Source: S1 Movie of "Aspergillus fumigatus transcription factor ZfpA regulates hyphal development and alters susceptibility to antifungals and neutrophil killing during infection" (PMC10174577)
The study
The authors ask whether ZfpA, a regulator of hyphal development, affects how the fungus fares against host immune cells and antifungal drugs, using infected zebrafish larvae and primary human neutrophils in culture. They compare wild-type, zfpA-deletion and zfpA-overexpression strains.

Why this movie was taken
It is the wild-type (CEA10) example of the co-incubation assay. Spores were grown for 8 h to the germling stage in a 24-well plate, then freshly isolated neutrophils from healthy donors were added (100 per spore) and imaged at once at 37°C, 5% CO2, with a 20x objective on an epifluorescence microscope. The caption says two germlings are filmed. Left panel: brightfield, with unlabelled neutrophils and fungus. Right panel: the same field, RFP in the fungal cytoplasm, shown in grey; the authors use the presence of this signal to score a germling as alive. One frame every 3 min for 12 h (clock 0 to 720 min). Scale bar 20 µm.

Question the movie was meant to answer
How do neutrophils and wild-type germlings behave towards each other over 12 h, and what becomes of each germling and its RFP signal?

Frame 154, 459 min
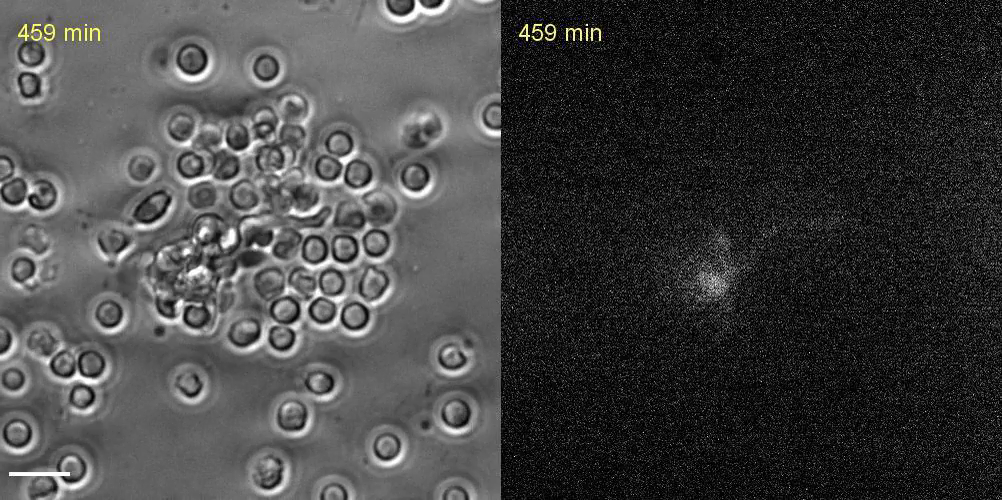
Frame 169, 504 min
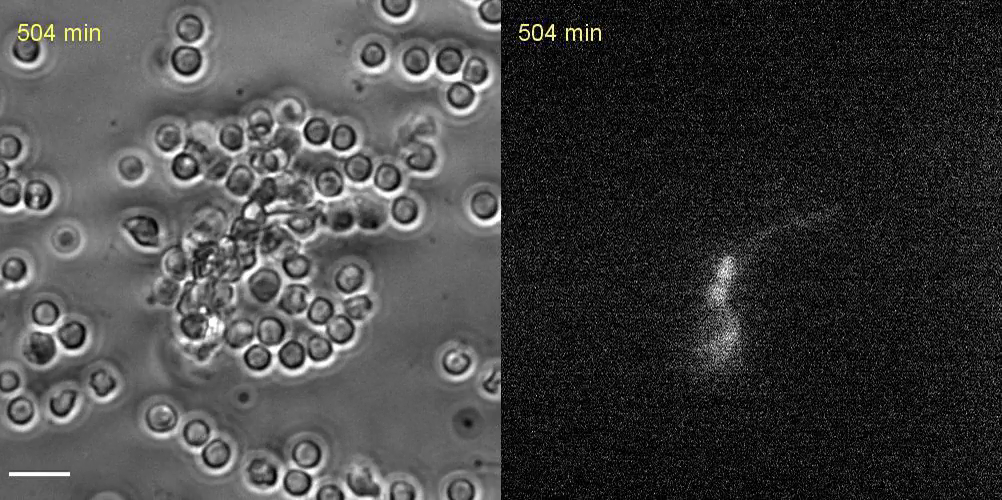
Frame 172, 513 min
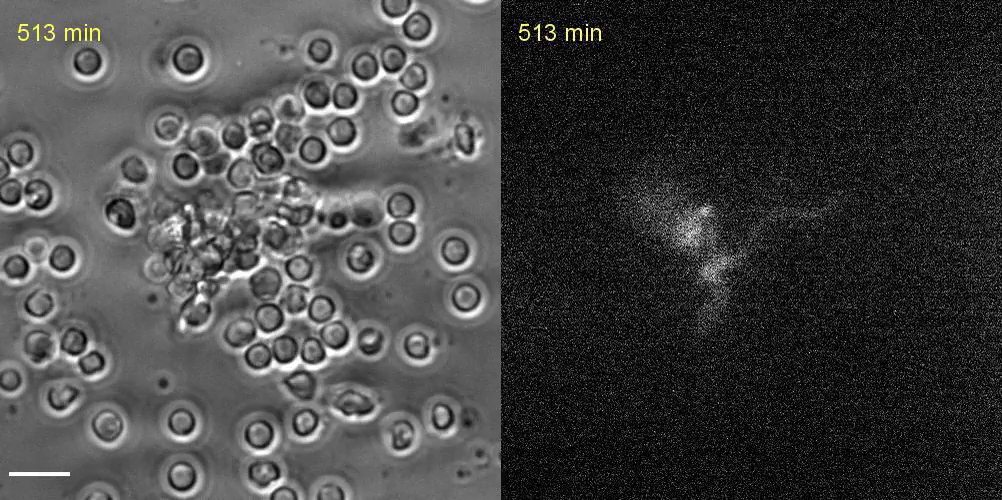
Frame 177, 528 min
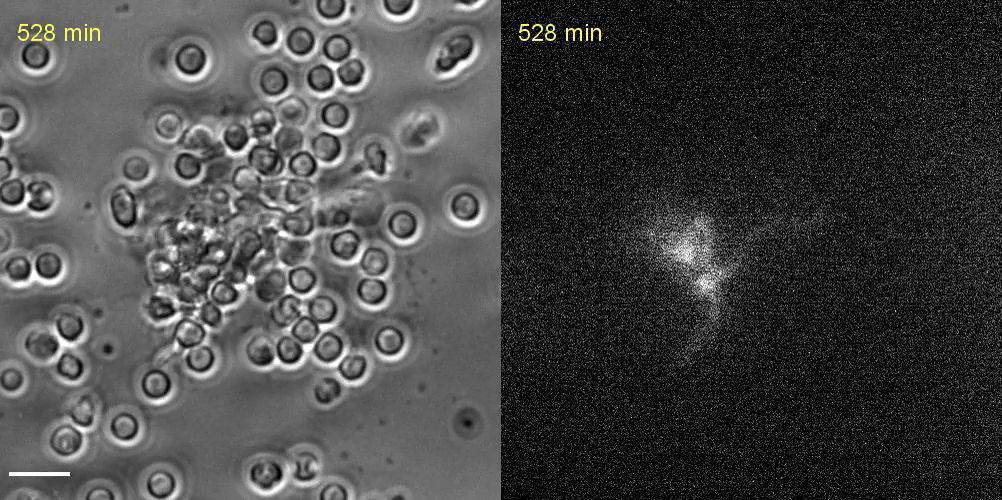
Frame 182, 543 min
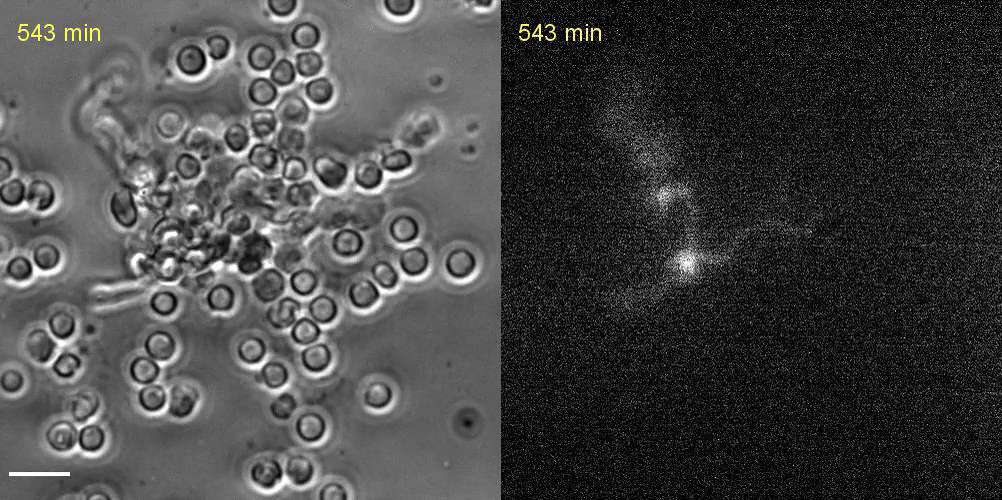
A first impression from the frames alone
The long tube stalls where its tip meets a pair of neutrophils, and lengthens again after they flatten or break down. Seen: the tube creeps between cells until about 450 min, and its end then lies beside two adjoining dark cells that had been there for hours. At 459, 471, 492 and 504 min the end is still next to them. From about 513-543 min the pair turns into a broad, pale smear with compact dark spots, and the notes date renewed lengthening from about 565 min. Inference: one or two neutrophils capping a tip may be enough to hold it. The notes instead linked the stall to renewed attack at the base. Tip stalling by contact would be a local restraint that ends when those cells die or let go. The timing could be coincidental, and tilting affects the length estimates.

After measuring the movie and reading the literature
Fungal tip stalls at two immune cells
In one movie, a growing tube of the mould Aspergillus stopped for nearly two hours on reaching two immune cells and moved on after those cells flattened and a third left it, but the same tip later slid past another immune cell, so the cause of the stop is untested.

One tip, one long stall: the observation holds, the cause does not follow. The key test of locality, whether a sister branch kept growing, was run and is inconclusive. Cell removal, a death dye and depth information are not available.

What is seen. In brightfield the survivor's tube creeps toward a settled pair of dark cells at about 0.3 µm/min, closes the gap and stops on apparent contact at about 438-444 min, bending upward along the nearer cell. The RFP kymograph agrees: for 20 frames the tip stays within about 10 px and its slope is indistinguishable from zero.

The pair flattens at about 507-531 min, but the tip does not then grow. The body moves and carries it back about 8 µm. After correction, and by length from the junction, growth returns only at about 546-564 min, 35-50 min after flattening. Meanwhile a third neutrophil has moved onto the distal tube at about 486 min. A cell stays there until about 561 min, and the tube looks bare just as growth returns. This fits the restart better than the pair's collapse. The tube then crosses the place where the pair lay.

What counts against a simple capping story. At about 640-690 min the same tip meets a lone round neutrophil, pauses for at most about 12 min and slides past. So 1 of 2 clear contacts gave a long stall. In the OE::zfpA movie, 2 of 2 tips slow or stop with no visible cell on the apex. I first thought a sister branch grew through the stall. Measured, its length is scattered before frame 179, shows little change over frames 179-185, and jumps as the germling changes pose and the stalled tube restarts. Total RFP rises, but tilt and focus affect it. A germling-wide pause is therefore a live rival.

I put about 45% on tip arrest linked to neutrophils at the end, about 25% on the pair as main restraint, and about 30% on germling-wide or spontaneous slowing. The claim covers this one tip.

The source paper does not analyse stalls in the passages and figures I opened, including Figs 3 and 4. The nearest work, PMC5261818, already shows neutrophils and obstacles slowing A. fumigatus tips. What remains is one long, reversible example at settled swarm cells. A useful test is tip speed against apex contact across all filmed germlings, with a death dye and z-stacks.

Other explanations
Rivals overlap, so the figures do not sum to 100%.

1) Germling-wide or spontaneous slowing, coincident with contact (about 30%). For: S3 tips pause without an apical cell (2 of 2), and here the sister branch's clear lengthening and the tube's restart fall together at frames 186-189. Against: the halt matches arrival at the pair, and summed RFP rises from about 139,000 to 438,000 (frames 150-186), although that sum depends on tilt, focus and reporter level and is not a growth measure.

2) A third neutrophil held the tip for the later part (about 40% that it contributed). For: it is on the distal tube from frames 163-170, a cell remains to about frame 188, and the bare tube appears at 189-191. Against: the stall began about 45 min earlier.

3) Attack or pulling at the base (about 20%). For: the swarm moves the tube back about 8 µm at frames 166-187, and a pose change accompanies restart. Against: the halt starts earlier, at a fixed position.

4) Hidden growth in z or tilt (about 10-15%). For: the end turns upward and the body tilts. Against: tip x is flat for 20 frames in RFP and brightfield, and body-corrected values are flat too.

5) Passive blocking by crowded cells rather than active restraint: not separable. The pair was wedged in a packed rim; the later lone cell could yield.

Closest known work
Nearest: PMC5261818 (opened, checks, passages). Human neutrophils engaging A. fumigatus tips cause a transient fall in leading-tip velocity; single neutrophils can induce new tips; obstacles, cold and iron chelation that slow or stall tips also induce branching. The authors think single neutrophils are unlikely to block physically. Same: a neutrophil-linked, temporary pause of a tip. Left as new: one example of a tip running into settled, swollen swarm cells, waiting about 100-120 min and lengthening again after they flatten and a third cell leaves.

PMC12256248 (opened, a check, passages): swarms restrict Candida albicans hyphal growth, measured by area, not by tip.

PMC4371639 (abstract only): Candida tips reorient on touching small obstacles, like the bend here.

PMC8053999 (abstract only): immune cells fold and damage hyphae.

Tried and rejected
Claim withdrawn: that a sister branch grew at about 0.5 µm/min during the stall. Measured lengths do not show this, and the tracer picked wrong ends in several frames (for example right tip at 174-176, 178, 186, 187 and 190).

A geodesic length from the bright body was unreliable before frame 164. The pre-halt slope from RFP alone was uninformative (0.06 µm/min, CI -0.62 to 0.44), so approach speed rests on brightfield by eye. The automatic dust-spot search for stage drift failed. Body-shift matching may slide along the tube. No repeated frames were found in the RFP panel.

The idea that the pair sat on the dead first germling could not be tested: its signal faded nearby at about 60-66 min and no remains could be followed. Whether growth resumed from the original apex or a side branch at the old bend is not settled.

